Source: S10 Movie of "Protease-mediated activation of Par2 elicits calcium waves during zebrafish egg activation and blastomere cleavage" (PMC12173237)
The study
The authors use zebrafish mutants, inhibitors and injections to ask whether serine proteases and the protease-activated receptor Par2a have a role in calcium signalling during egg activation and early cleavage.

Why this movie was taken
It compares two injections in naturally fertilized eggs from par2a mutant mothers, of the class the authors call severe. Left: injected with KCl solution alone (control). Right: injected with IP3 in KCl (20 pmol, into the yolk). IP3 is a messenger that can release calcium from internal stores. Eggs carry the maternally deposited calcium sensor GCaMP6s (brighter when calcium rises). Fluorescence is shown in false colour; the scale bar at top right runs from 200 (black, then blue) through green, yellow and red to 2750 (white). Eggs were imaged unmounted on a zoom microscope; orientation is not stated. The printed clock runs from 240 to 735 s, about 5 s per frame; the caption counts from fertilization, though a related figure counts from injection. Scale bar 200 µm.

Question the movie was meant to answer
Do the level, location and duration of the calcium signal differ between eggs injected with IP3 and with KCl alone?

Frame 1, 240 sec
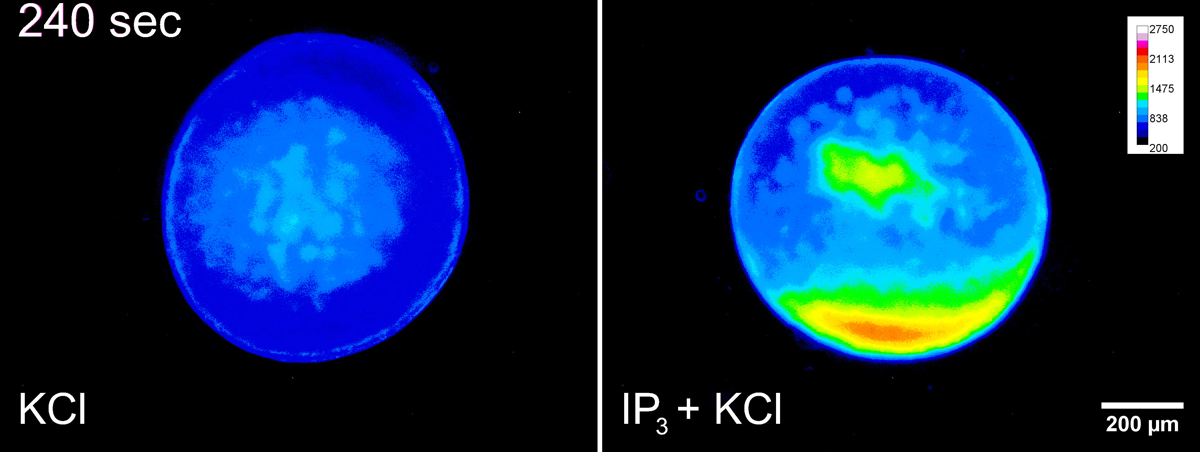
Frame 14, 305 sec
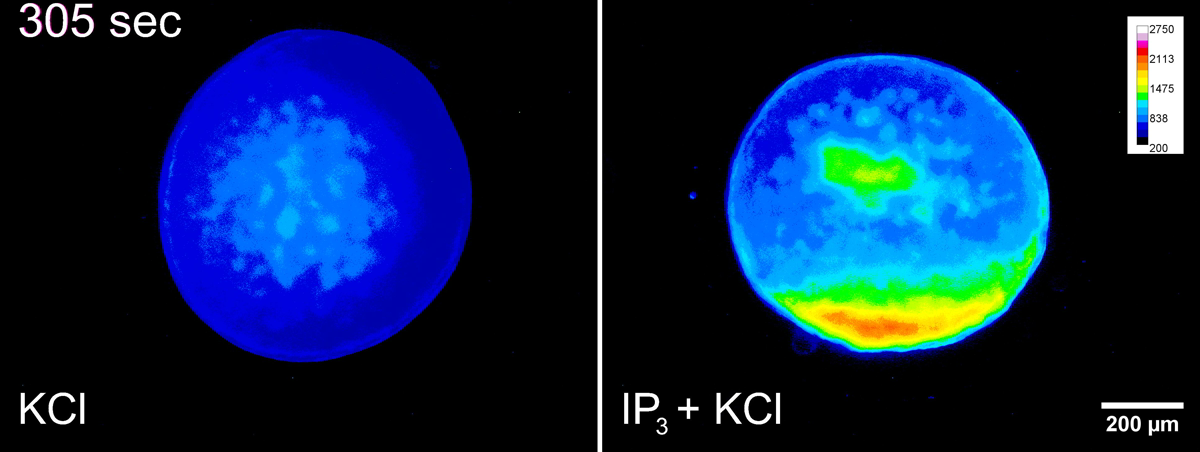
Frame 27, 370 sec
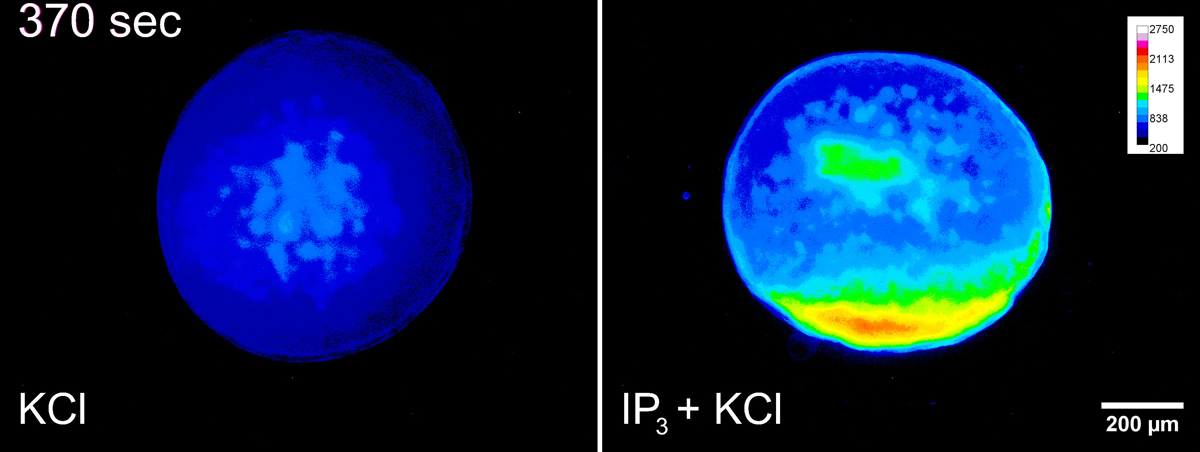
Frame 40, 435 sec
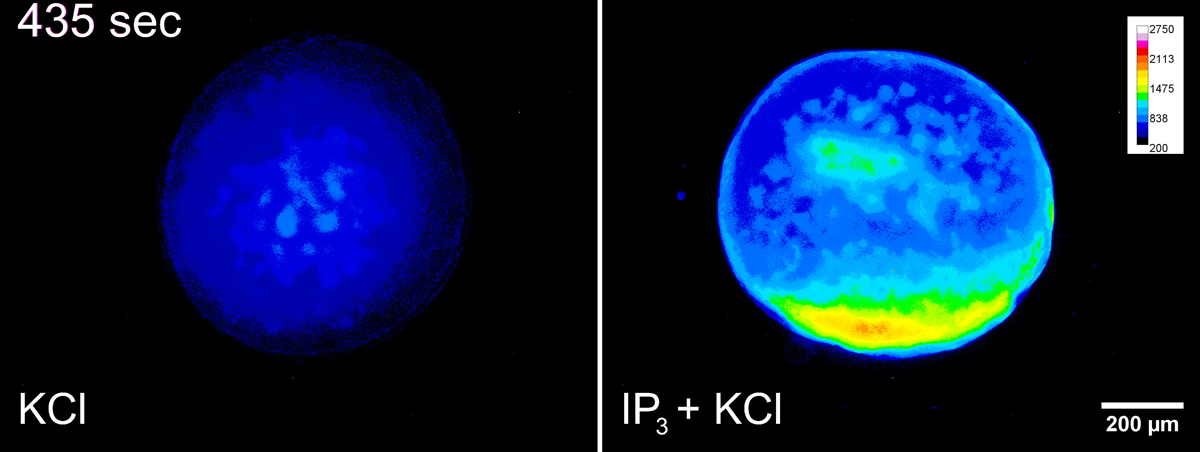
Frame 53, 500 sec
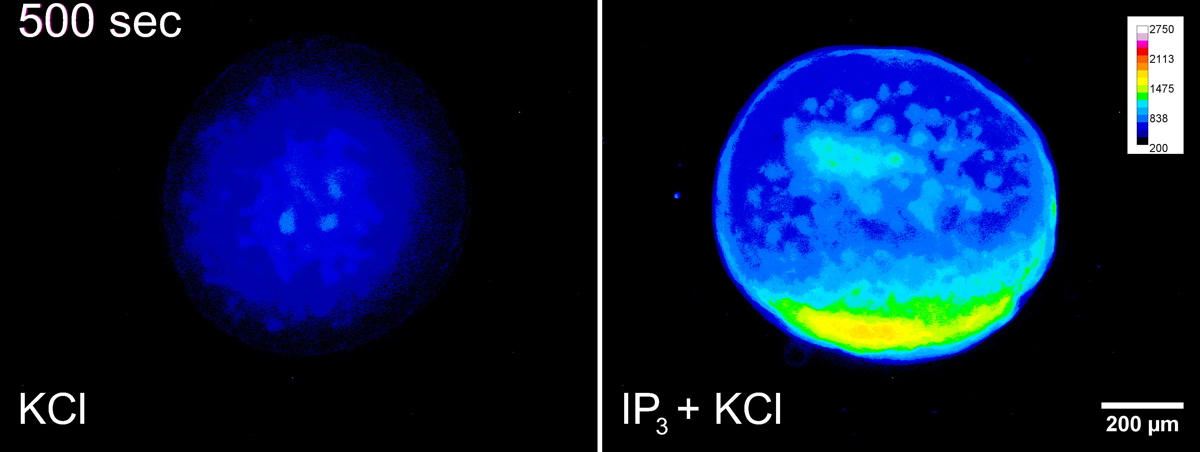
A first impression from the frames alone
IP3 egg first shortens along the cap axis, then expands for minutes, while the KCl egg keeps its size. Frames: the IP3 egg shortens slightly along the cap axis to about 370 s. It then widens from about 805 to 905 µm and also lengthens along the cap axis by a smaller amount. Yolk-associated pockets spread apart too, so the cell itself changes and chorion lifting alone cannot explain it. The KCl outline stays near 740-750 µm while it can be seen. Background notes: a fertilized wild-type egg in this study also contracts and then widens. Inference: direct IP3 may restore the contraction-relaxation programme, exocytosis-driven addition of membrane, or water uptake, in eggs lacking maternal Par2a. The background asks only about calcium, so a mechanical rescue would be new. Flattening of an unmounted egg, rotation or injection damage remain possible.

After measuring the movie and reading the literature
IP3-injected mutant egg widens; cause unproved
One mutant zebrafish egg injected with IP3 became about 13% wider over eight minutes, but two of four severe mutant eggs that got no IP3 also widened, so this movie does not show that IP3 restored the movement.

The tests that would settle this are missing: more IP3 and KCl eggs, a side view, and frames before 240 s. The one control test available, severe mutant eggs without IP3, went against an IP3-specific effect: 2 of 4 widened.

The widening itself is real in the single IP3 egg. It grows from 805 to 909 µm across and from 785 to 840 µm along the cap axis, 23% in projected area, alike at four thresholds. Falling calcium signal would shrink a thresholded outline, so dimming is not the cause, and background specks stay still. Pockets inside also spread, but unevenly, so I do not claim a uniform stretch. The early shortening is only 2-3% in one axis, lowest at about 285-330 s, with no fall in area. The KCl egg measures about 780 by 830 µm, not 740-750, and does not widen; later it is too dim to size.

Normal activation offers a ready explanation. In four other fluorescence movies, 5 of 5 wild-type or uninhibited eggs contract and then re-widen by 11-31% in area. One uninjected severe egg (S7) does not widen while its edge can be followed. On this evidence alone, IP3 seems to bring back the normal sequence.

Several measurements disagree. In brightfield S4, which does not depend on calcium brightness, both uninjected severe eggs widen in 10 min, by about 10% and 17%. A mild mutant egg and a benzamidine-treated egg re-widen by 6-7%. The two wild-type eggs in S4 do the opposite of the fluorescence eggs, widening briefly and then shrinking; refocusing and an uncertain clock zero may contribute. Egg-to-egg variation is therefore nearly as good an explanation as IP3. One view cannot separate relaxation or flattening from swelling.

The paper shows that IP3 rescues calcium, granule release, chorion lift and blastodisc, and plots a chorion-to-embryo ratio in uninjected eggs. I found no egg-size trace after IP3, though the text was read by passages. The nearest paper is the source itself; contraction triggered by calcium is established in frog eggs, and actin-dependent reorganisation in zebrafish eggs. My searches found no direct match.

Verdict: a sound measurement of widening in one egg, probably ordinary activation behaviour, with its link to IP3 unproved. Measuring egg area in the authors' four KCl and five IP3 recordings would be the cheap next test.

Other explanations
1. Widening independent of IP3, varying between severe eggs (about 40%). For: S4 uninjected severe eggs grow 0-10 min, fertilized 17545 to 19223 (+10%), unfertilized 18901 to 22038 (+17%); the second threshold gives +5% and +16%. Against: the KCl and S7 severe eggs do not widen; S4 appears refocused after its first frame and its clock zero is uncertain.
2. Injection damage (about 7%). For: one injected egg, not followed here. Against: the KCl-injected egg does not widen, n = 1.
3. Zoom, drift or threshold artefact (under 3%). Against: steady rise at four thresholds, fixed specks.
Geometry, a separate question under any cause: flattening or relaxation of an unmounted egg (more likely) versus real volume gain from water or membrane (less likely). No orthogonal view, so neither is shown. S4 WT eggs shrink in projection later, which does not fit lasting swelling as a general rule. Rolling of a non-round egg could add to one axis but both axes grow.

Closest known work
PMC12173237 (source, opened): nearest. IP3 rescues calcium, granule release, chorion lift and blastodisc in the same eggs; its WT movies contain contraction and re-widening when measured. Left as new: only the size trace of one IP3 egg, cause unknown.
PMC4227238 (opened, passages): Xenopus calcium transient triggers cortical contraction; other animal, no late widening described in the passages read.
PMC8446563 (opened, passages): review; zebrafish calcium waves drive granule exocytosis and actin-dependent cytoplasmic reorganisation; no egg-size time course in the passages read.
PMC11302925 and PMC11821946 (opened, keyword passages; none found in the latter): zebrafish granule and activation mutants, no egg-body widening found.
PMC10866705 (abstract only): ascidian actomyosin shape change after fertilization.

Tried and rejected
Radial edge segmentation of S4 jumped to the chorion, discarded. Yolk-colour segmentation followed severe eggs well but missed part of the WT blastodisc and dark rim, so WT S4 areas are rough; a first colour segmentation gave severe +11% and +16%. The outside particle was tracked only to frame 61 (x 98.6 to 74.0, outward); later values pick up the egg. Late KCl, S7 severe and benzamidine outlines fade below the display floor and were not used as size. Scripts 1 and 19 gave no result. In my first draft, a sentence on area dip was garbled and the benzamidine and S4 WT counter-measurements were left out; corrected here.

